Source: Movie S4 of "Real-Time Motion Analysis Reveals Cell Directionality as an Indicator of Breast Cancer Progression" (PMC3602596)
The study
The authors film sheets of human breast cell lines of the MCF10A series, which share a genetic background but differ in malignancy (M1 non-transformed, M2 premalignant, M3 tumorigenic, M4 invasive and lung colony-forming in mice). They measure motion in the sheets by particle image velocimetry, with or without EGF or LPA.

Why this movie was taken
It is the control recording for M4 (MCF10CA1a) cells, one of a set covering the four lines. Cells were grown overnight in an insert on collagen IV-coated glass; the insert was removed to leave a cell-free area, here on the left, with the sheet on the right. Cells were serum-starved for 5 h, then kept in 0.1% horse serum without added EGF or LPA. Single panel, phase contrast, 10× objective, no fluorescent marker. One image every 2 min for 12 h; no clock is printed. Scale bar 100 µm.

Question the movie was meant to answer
How do M4 cells, at the edge and deeper in the sheet, behave over time next to open space under control conditions?

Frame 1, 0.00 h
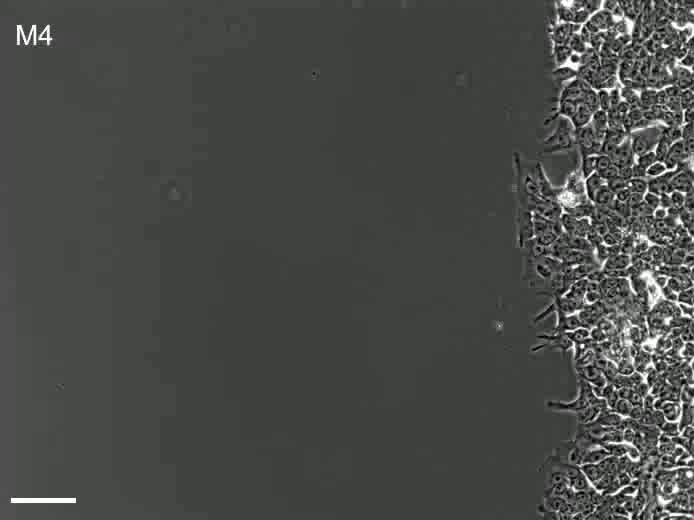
These M4 cells are invasive breast epithelial cells growing as a sheet on collagen IV, a basement-membrane protein they probably grip through integrins. In related epithelia, an edge cell facing open space pushes out a lamellipodium by Rac- and Arp2/3-driven actin assembly and pulls on its matrix adhesions, while cadherin junctions pass that force to the cells behind, so the sheet can advance together. Weaker junctions would let cells slide past one another or leave singly. EGF normally drives much of this motility in the MCF10A series, so the starved, low-serum control asks what M4 cells do with little outside stimulation: whether the edge advances, and whether motion reaches deeper rows.

At the start, the sheet is crowded and mostly continuous. Its cells are small and polygonal to rounded, and bright phase halos along many borders suggest they are thick and not tightly flattened together. A few very bright patches are probably rounded, dividing or dying cells, or material lying on top. The edge is uneven: some cells have spread thinly into the space, and others extend narrow processes, which could be early protrusions or strands left when the insert was lifted. No cell has clearly separated from the sheet, and one frame cannot show motion.

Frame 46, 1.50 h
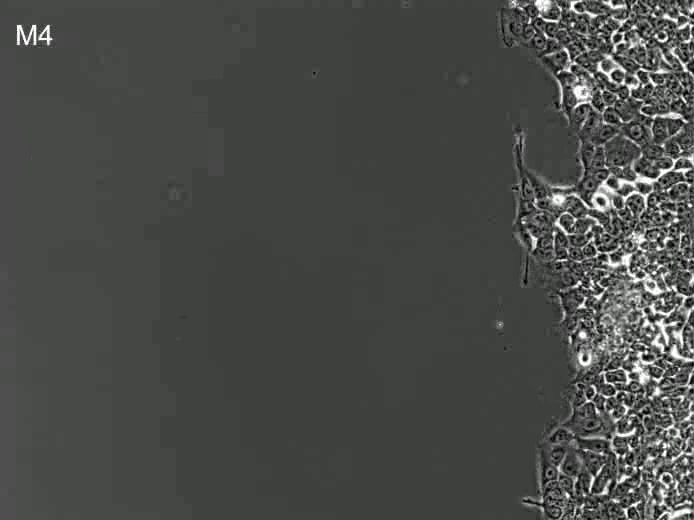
The M4 edge is remodelling itself more than advancing as a front, and the sheet is only starting to move. During the first half hour its front rows draw back by about 5 µm, perhaps recoiling as processes let go; by 1.5 h they move outward at about 20 µm/h at the top and 10 µm/h or less elsewhere, so traction is probably still building. Cells at the top have moved outward by several cell widths, some perhaps entering from beyond the field. The foremost cluster has barely advanced, and the edge just below it has drawn back slightly. Between anchored cells the margin has become smooth, concave arcs, which suggests actomyosin tension; the curvature alone cannot show an actin cable.

Several narrow processes are withdrawn within the first hour. One lower down first lengthens, then thins and is gone by the end, so at least some are living protrusions, probably failing to hold adhesion. One edge cell rounds up by about 0.95 h and separates into two bodies at 1.24–1.30 h; one flattens at once while the other stays bright, so it probably divided. Deeper cells change neighbours and outlines, and no cell has left the sheet.

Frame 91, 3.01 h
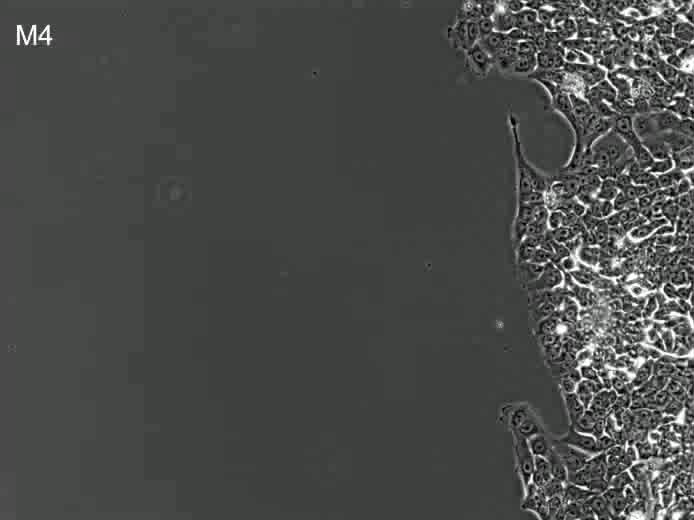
The M4 sheet now advances in multicellular lobes rather than as a level front, despite starvation and no added EGF. The top lobe gains about three more cell widths, and near the bottom a cluster pushes out behind a broad, ruffled margin, probably an actin-rich lamellipodium. Both remain attached to the sheet, so junctions still hold under traction. The margin below the old foremost cluster reverses its earlier retreat: from about 1.9 h its cells fill the hollow and straighten the edge, while the cluster's lower process shortens and is lost into it. The cluster itself hardly moves and keeps its upper process, so a long process does not predict advance here; the bay beside it stays smooth and concave, consistent with edge tension.

Rows behind already travel outward too. In the top lobe, cells 150–260 µm from the edge move at about 25–35 µm/h, nearly as fast as the front rows; elsewhere cells at that depth move at about 6–15 µm/h. Junctions or crowding probably couple them. They also shift, elongate and in places flatten. Two rounded cells become paired bright bodies and then flatten, probably divisions, which could add cells but are too few to explain the advance.

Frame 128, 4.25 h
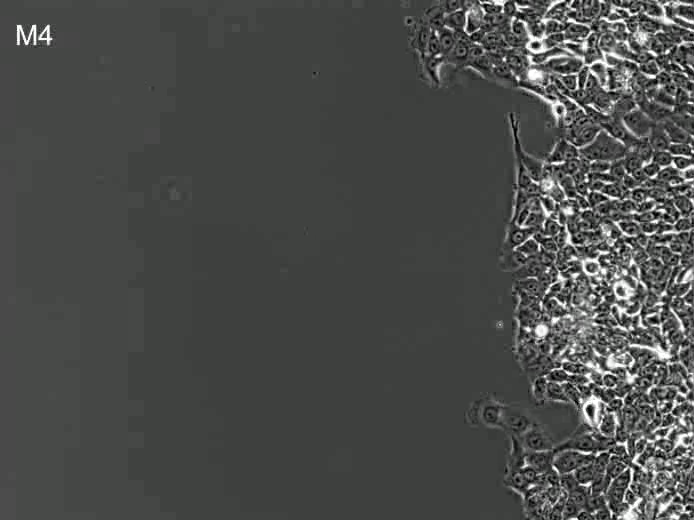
The M4 cells keep advancing as cohesive lobes, and the rows behind still travel with them. The top lobe gains about two more cell widths; its front rows move outward at about 30–40 µm/h, and cells 150–260 µm from its edge slow from about 35 to 15 µm/h by the end. At the lower lobe, a leading cell with a thin, fan-shaped margin draws out a short file of cells still joined to the sheet, which suggests leader-like traction passed through junctions. The margin between the old foremost cluster and this lobe advances about one cell width. A bright body several cells behind the top lobe and another behind this margin move outward by about as much as the edge beside each, so the sheet is being displaced, not just its front cells stretched.

The old cluster still barely advances, and its process stays put, probably anchored. Beside it, the bay's smooth arc holds until about 3.8 h, then creeps inward as cells spread thinly into it, so edge tension may be yielding to protrusion. A cell at each bay's inner margin is rounded and bright by the end; mitosis or contraction could explain this, and no daughters are visible.

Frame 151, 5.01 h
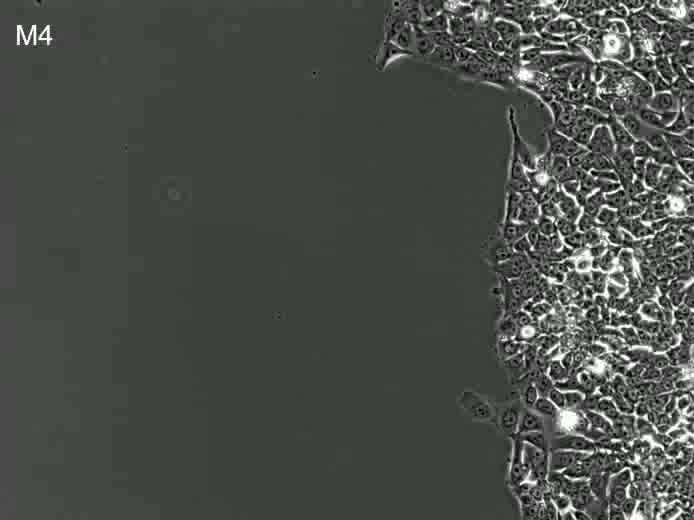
The M4 sheet closes its lower bay while its lobes keep advancing, still without a lone cell leaving. Cells from the margin above and from the file converge until, by about 4.9 h, they nearly meet across the gap. The rounded cell on that bay's inner margin turns into a bright, granular mass at about 4.75 h and does not re-spread, so death with blebbing now seems likelier than mitosis. The other bay's rounded cell flattens back into the edge within minutes, with no daughters resolved, which favours transient contraction.

The top lobe's tip gains about two cell widths, but the bright body behind it moves far less, so this lobe is now lengthening as well as being carried forward. Along the middle margin, edge and bright body advance together by nearly a cell width, as expected if junctions or crowding couple the rows. The leader narrows, and its link to the file thins without clearly breaking. The old cluster's process persists, its base creeping only slightly.

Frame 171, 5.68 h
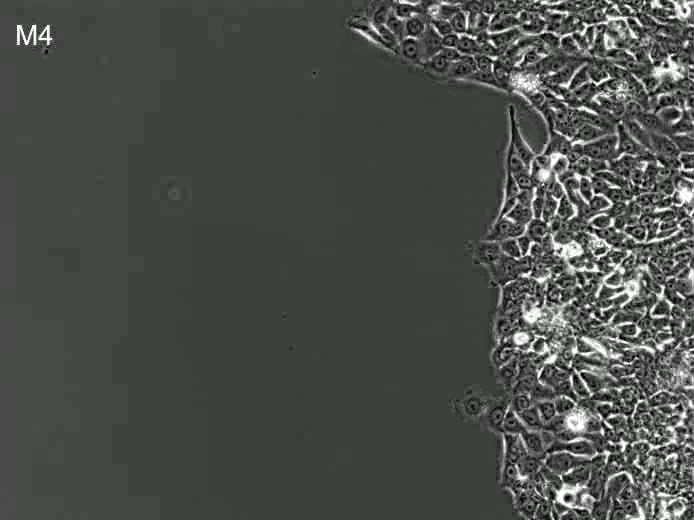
The M4 sheet extends an outgrowth midway along its edge and gathers its lower leader back toward the cells behind. Midway, a ruffled cell that has been protruding since about 4.5 h pushes out by roughly one more cell width, probably through actin assembly. The margins either side are drawn into smooth concave arcs, as expected if tension runs between a protruding cell and its anchored neighbours.

At the lower lobe, the leader gains little while its follower moves up and neighbouring cells fill the former bay. That narrows the gap and argues against imminent detachment. The granular mass there stays nearly still while cells around it move outward by about 8 µm on average, so it is probably a dying cell loosely attached on top.

The top lobe's tip gains one to two cell widths, but the bright body at its base barely moves and becomes granular; as possible dying material, it is a weaker tracer of sheet motion than I assumed. Deeper cells keep changing shape and neighbours. The old cluster's process remains anchored.

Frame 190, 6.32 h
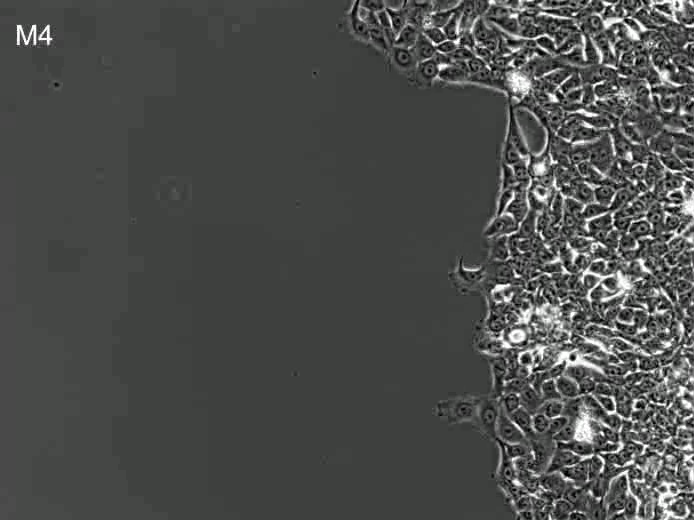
The M4 sheet now pushes out single leaders on narrow links, while elsewhere it fuses edges across open space. The ruffled cell midway advances by about one cell width, mostly by 6.0 h. It then turns downward along the edge, drawing its upper-rear margin into a bright, concave horn, probably a trailing part still anchored as the front pulls. A thin bridge still joins it to the sheet, so it has not escaped.

The lower leader also gains about one cell width. Its follower moves out less but stays joined, which fits traction shared through junctions. Between these leaders, a smaller bulge advances.

The old cluster's process, so long static, now meets the base of the top lobe, apparently enclosing the bay as a hole. The lobe's tip stalls while its flank cells spread outward, blunting it. Behind the edge, several bright bodies vanish within minutes, by flattening or detaching; phase contrast cannot say which.

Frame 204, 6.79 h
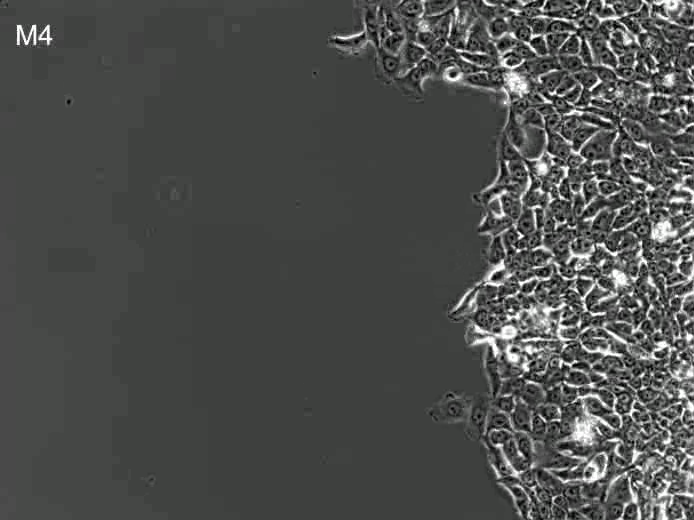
The M4 edge now favours slender, polarised leaders, and the hole enclosed at 6.32 h is being filled. The midway leader narrows from a broad, ruffled cell into a spindle and slides along the margin, ending linked to the sheet by a thin tail with a bright knot at its base. Probably its front pulls while its rear adhesions and junctions resist; it is stretched rather than free. A similar spindle emerges from the top lobe's tip by 6.72 h, ending its stall.

The lower leader and its follower move out together by about half a cell width, again fitting linked traction. Thin cells spread into the hole from its upper end, so crawling contributes to closure, although edge contraction could help. The old cluster, long nearly static, puts out pointed protrusions from its outer margin. The bulge between the leaders creeps outward, with bright strands converging on it that suggest local tension. A cell on the top lobe's flank rounds up at about 6.6 h, possibly entering mitosis; no daughters are visible.

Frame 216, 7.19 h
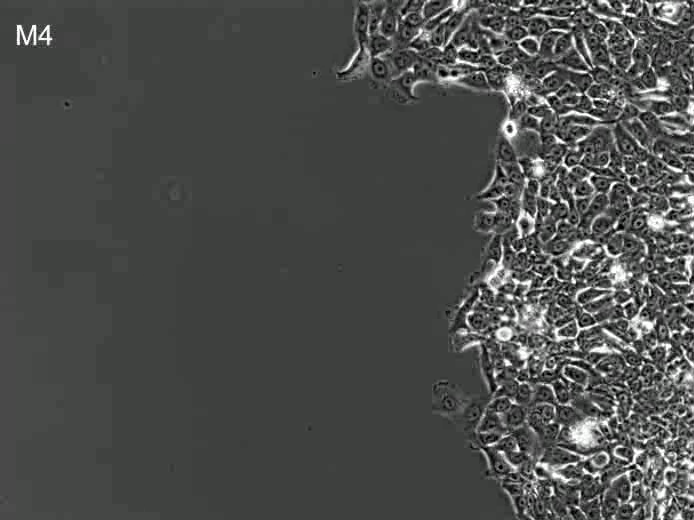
The M4 sheet divides at its edge and draws its slender leaders back into a broader front. The rounded cell on the top lobe's flank splits at about 7.0 h into two bodies that flatten side by side along the margin, confirming mitosis roughly 0.4 h after rounding. Another cell rounds up beside the hole by 7.0 h, possibly entering mitosis. The hole loses its bright inner rim and keeps shrinking, although a thinly spread cell can look much like bare substrate.

The midway spindle stops extending. Cells behind it fill the gap and the bulge below catches up, so its tether ends in reintegration rather than escape. The top lobe's spindle swings downward and fans out without net advance, which suggests repolarisation, as its front finds new adhesion sites. The lower leader gains little and broadens, while its follower and the margin below move outward by up to half a cell width. The old cluster's lower points become a rounded, thin margin, probably a small lamellipodium.

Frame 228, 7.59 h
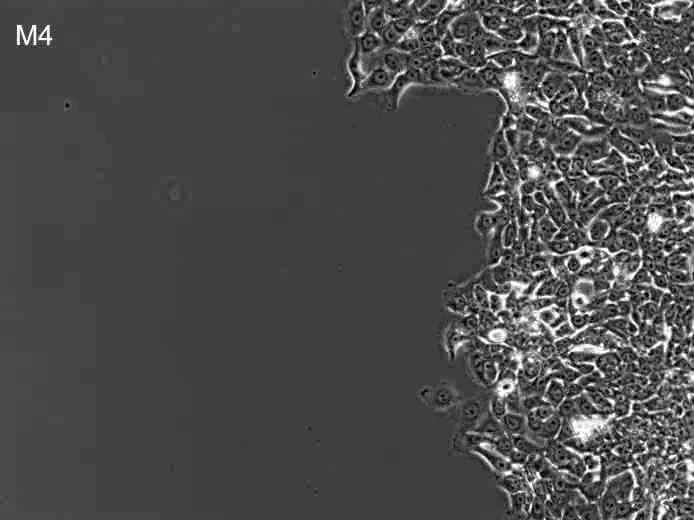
The M4 sheet closes its hole and advances by filling the hollows between leaders. The rounded cell beside the hole separates into two bright bodies by about 7.25 h, confirming mitosis, and they flatten by 7.52 h. Cells occupy the former hole by the end, so re-spreading daughters probably help seal it, along with neighbours crawling in.

The midway leader's tail and bright knot disappear into a straighter, thinly spread margin, completing its reintegration. The bulge below forms a curved, downward-pointing front, while cells beneath it push out by nearly one cell width. The lower leader hardly shifts its nucleus but extends a pointed process, and the margin below spreads forward as a thin sheet.

The top lobe's tip draws back slightly and lengthens downward, so it is still repolarising, and the old cluster's upper point shortens. A cell behind the lower leader rounds up by 7.32 h and stays round, possibly in mitosis. Several deeper cells also round, where death remains possible.

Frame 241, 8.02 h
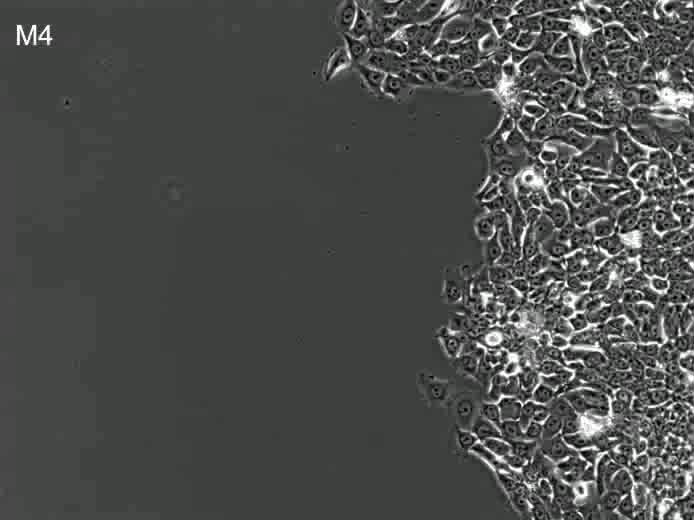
The M4 sheet resumes its outward advance by producing a fresh leader at the top lobe. After the tip's stall, a cell there narrows from about 7.8 h and points outward, gaining roughly one cell width while still joined to the lobe. The curved horn on the lobe's underside flattens into the margin, so this probably completes the repolarisation: protrusion and traction now concentrate in one cell.

Above the old cluster, cells spread into the hollow by nearly one cell width, whereas the cluster's outermost cells barely move. The midway bulge loses its downward-pointing front and spreads outward; the lower leader and follower gain little, and the leader's pointed process gives way to a broader front.

The rounded cell behind the lower leader appears to separate into two bodies by 7.82 h, then flattens, favouring division. Several deeper rounded cells also flatten or disappear, while others newly round, at least some perhaps entering mitosis.

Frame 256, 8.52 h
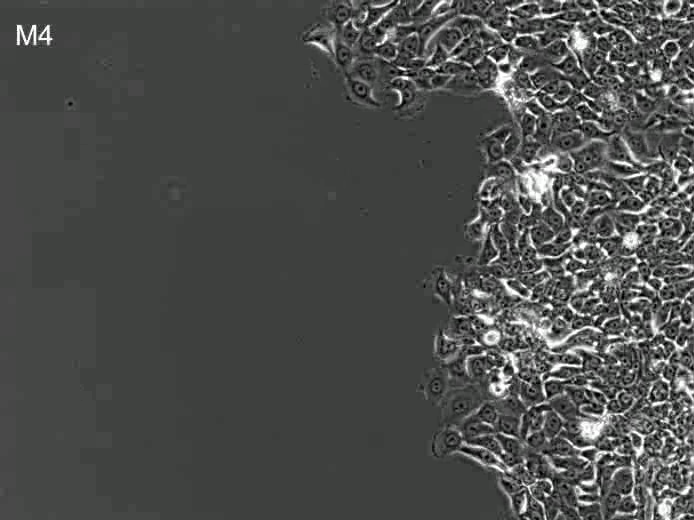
The M4 sheet keeps renewing its leaders, while cells behind the edge round up with uncertain fates. The top lobe's leader gains about one cell width and swings upward, its front spreading and its rear drawn into a bright concave margin still joined to the lobe. Beside it, underside cells spread down toward open space, so protrusion there is again shared. At the lower margin, a cell formerly behind the lower leader flattens from about 8.3 h and advances about one cell width behind a broad, thin front, probably a lamellipodium. The previous leader and its follower hardly move, so leadership appears to pass between cells.

Several rows behind the old cluster, a cell round since about 7.8 h, lying against an older bright body, becomes an enlarged, irregular bright mass by 8.19 h. That is about 0.4 h after rounding, the delay of this sheet's clear divisions, so overlapping daughters are possible; blebbing death would look similar. A neighbour also rounds, then merges visually with it. Behind the lower leader another cell rounds by about 8.15 h and forms two bodies from 8.42–8.46 h, probably a division. At the top lobe's base, the margin is drawn into a smooth strand and recedes slightly, consistent with edge tension.

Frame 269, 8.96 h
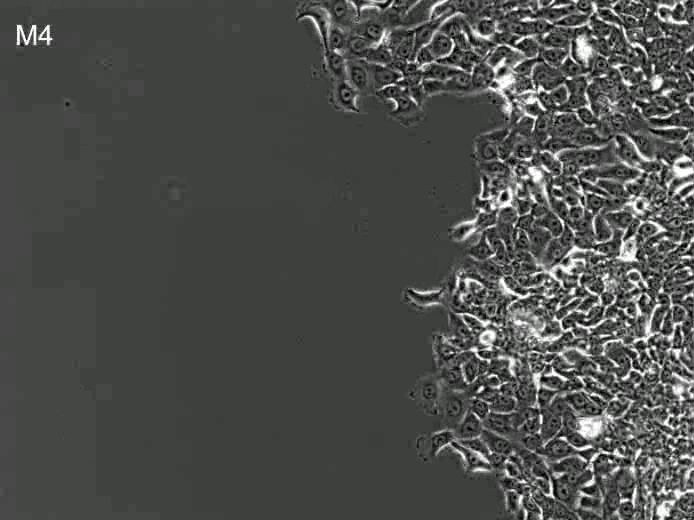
The M4 sheet sends out two new slender leaders, including one from the old foremost cluster, which had barely advanced for hours. At the midway bulge, a broad edge cell narrows from about 8.66 h into a spindle with a small fanned tip, gaining about one cell width. Its rear still joins the sheet, so it probably pulls against junctions and trailing adhesions, like the earlier tethered leader. The cluster's spindle gains a similar amount, so its long stillness was not a fixed state.

The lower-margin leader extends its thin front by nearly one cell width. The top lobe's leader swings further upward, drawn into a long concave edge, while cells beneath it spread outward.

The bright mass behind the cluster breaks up and shrinks from about 8.7 h to small remnants in a continuous sheet. Re-spreading daughters or loss of dying material could both leave this. Rounded cells behind the lower leader flatten or detach by about 8.7 h, leaving a small bright fragment, while others round up deeper, perhaps entering mitosis.

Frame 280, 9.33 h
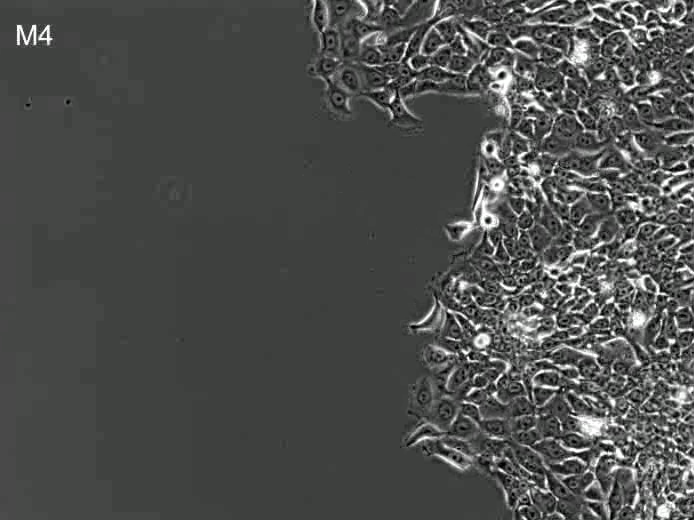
The M4 cells around the old foremost cluster now round up one after another, and protrusion gives way to local retreat. One cell above the cluster's spindle is round by about 9.03 h, another by 9.16 h, and a third, at the spindle's base, between 9.26 and 9.33 h. Mitotic entry is likely, but contraction or death is possible, and no daughters are visible. The margin beside them draws in slightly, and a thin strand is left stretched along it, probably still anchored at its ends. The spindle broadens but gains little.

The midway spindle swings downward without net advance, its base widening into a concave margin, like the earlier leaders that repolarised or were reabsorbed. The top lobe's leader loses its curved outer edge and withdraws or moves out of view. At the lower margin, by contrast, a cell narrows to a point and gains about one cell width, with its neighbours following. Deeper, another cell becomes round and bright by 9.09 h; its fate is unresolved.

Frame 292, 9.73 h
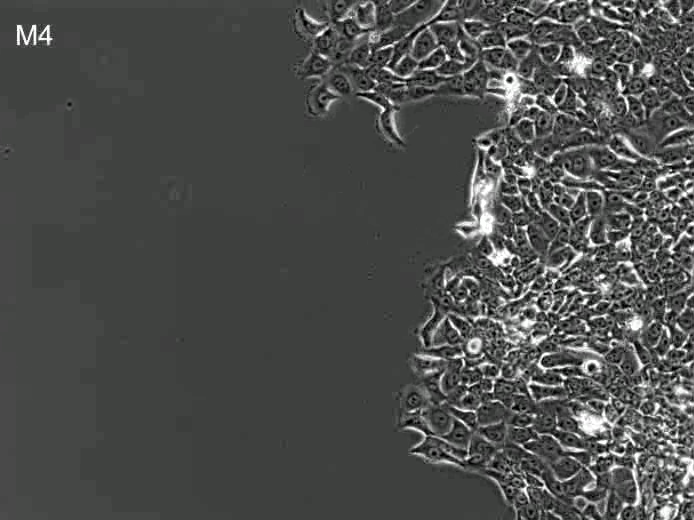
The M4 cells around the old foremost cluster divide one after another, settling the doubt at 9.33 h in favour of mitosis. The middle rounded cell becomes two bodies by about 9.46 h, the upper by 9.53 h and the one at the spindle's base by 9.73 h, each roughly 0.4 h after rounding. The upper pair is already flattening. A fourth cell just below rounds up by 9.39 h and looks paired by the end. This edge gains no ground and its spindle shortens slightly, probably because mitotic cells loosen their matrix adhesions and stop protruding; the taut strand stays anchored.

The midway spindle pulls in its tip by about 9.46 h and is reabsorbed. Elsewhere protrusion continues: the top lobe gains nearly one cell width, and an underside cell stretches into a curved, tethered leader. The lower margin advances less, with a concave arc between two points suggesting edge tension. Deeper, another cell rounds by about 9.59 h, its fate open.

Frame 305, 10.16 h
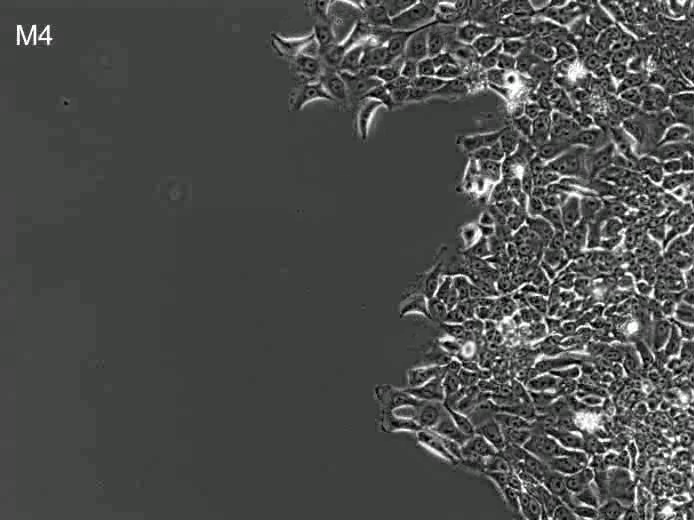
The M4 cells around the old foremost cluster come out of their run of divisions, and this stretch of edge starts protruding again. The daughters at the spindle's base flatten by about 10.16 h, and the fourth cell's pair by about 9.86 h, confirming its mitosis. The spindle cell itself pulls in its tip and rounds between 9.73 and 9.86 h; by the end it is less regular, with no daughters resolved, so mitosis remains only possible. At the corner above, a daughter of the upper division stretches outward by nearly one cell width. It is already extending before the taut strand shortens from its upper end, between about 9.86 and 10.0 h, probably as an adhesion lets go. Re-spreading after mitosis is therefore the likelier start of this advance, though lost tension could have helped it later.

Elsewhere, the top lobe and its tethered underside leader each gain about one cell width. A new leader emerges from the midway bulge, its underside concave. At the lower margin the upper point advances by a similar amount, while the lower one folds back into the edge from about 9.86 h, so leadership passes between neighbours again. Still no cell escapes alone.

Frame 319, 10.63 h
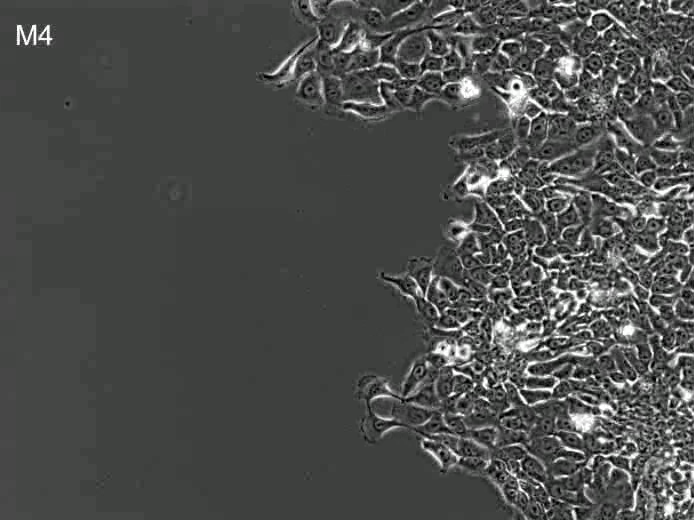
The M4 sheet keeps trading leaders, with tethers resolving by reabsorption at one site and deepening at another. On the top lobe, the curved underside leader folds back flat along the margin by about 10.4 h, while the tip cell narrows into a spindle and swings downward, gaining under one cell width. The midway leader also turns, but upward, gaining about one cell width, and the corner cell beside it spreads a broad, probably lamellipodial front. At the lower lobe, two neighbouring cells fan outward by a similar amount, drawing concave margins behind them, as expected if each pulls against shared junctions.

The rounded spindle cell of the old cluster shifts outward and partly loses its roundness without dividing, about 0.8 h after rounding; contraction now seems likelier than mitosis. A cell at the top lobe's base becomes a bright mass by 10.23 h and stays so, with mitosis or death still open. Above the lower lobe, an edge cell rounds up by about 10.3 h beside a round body present for hours, and splits into two bodies at 10.56–10.60 h, so it divides there while the older body stays unchanged.

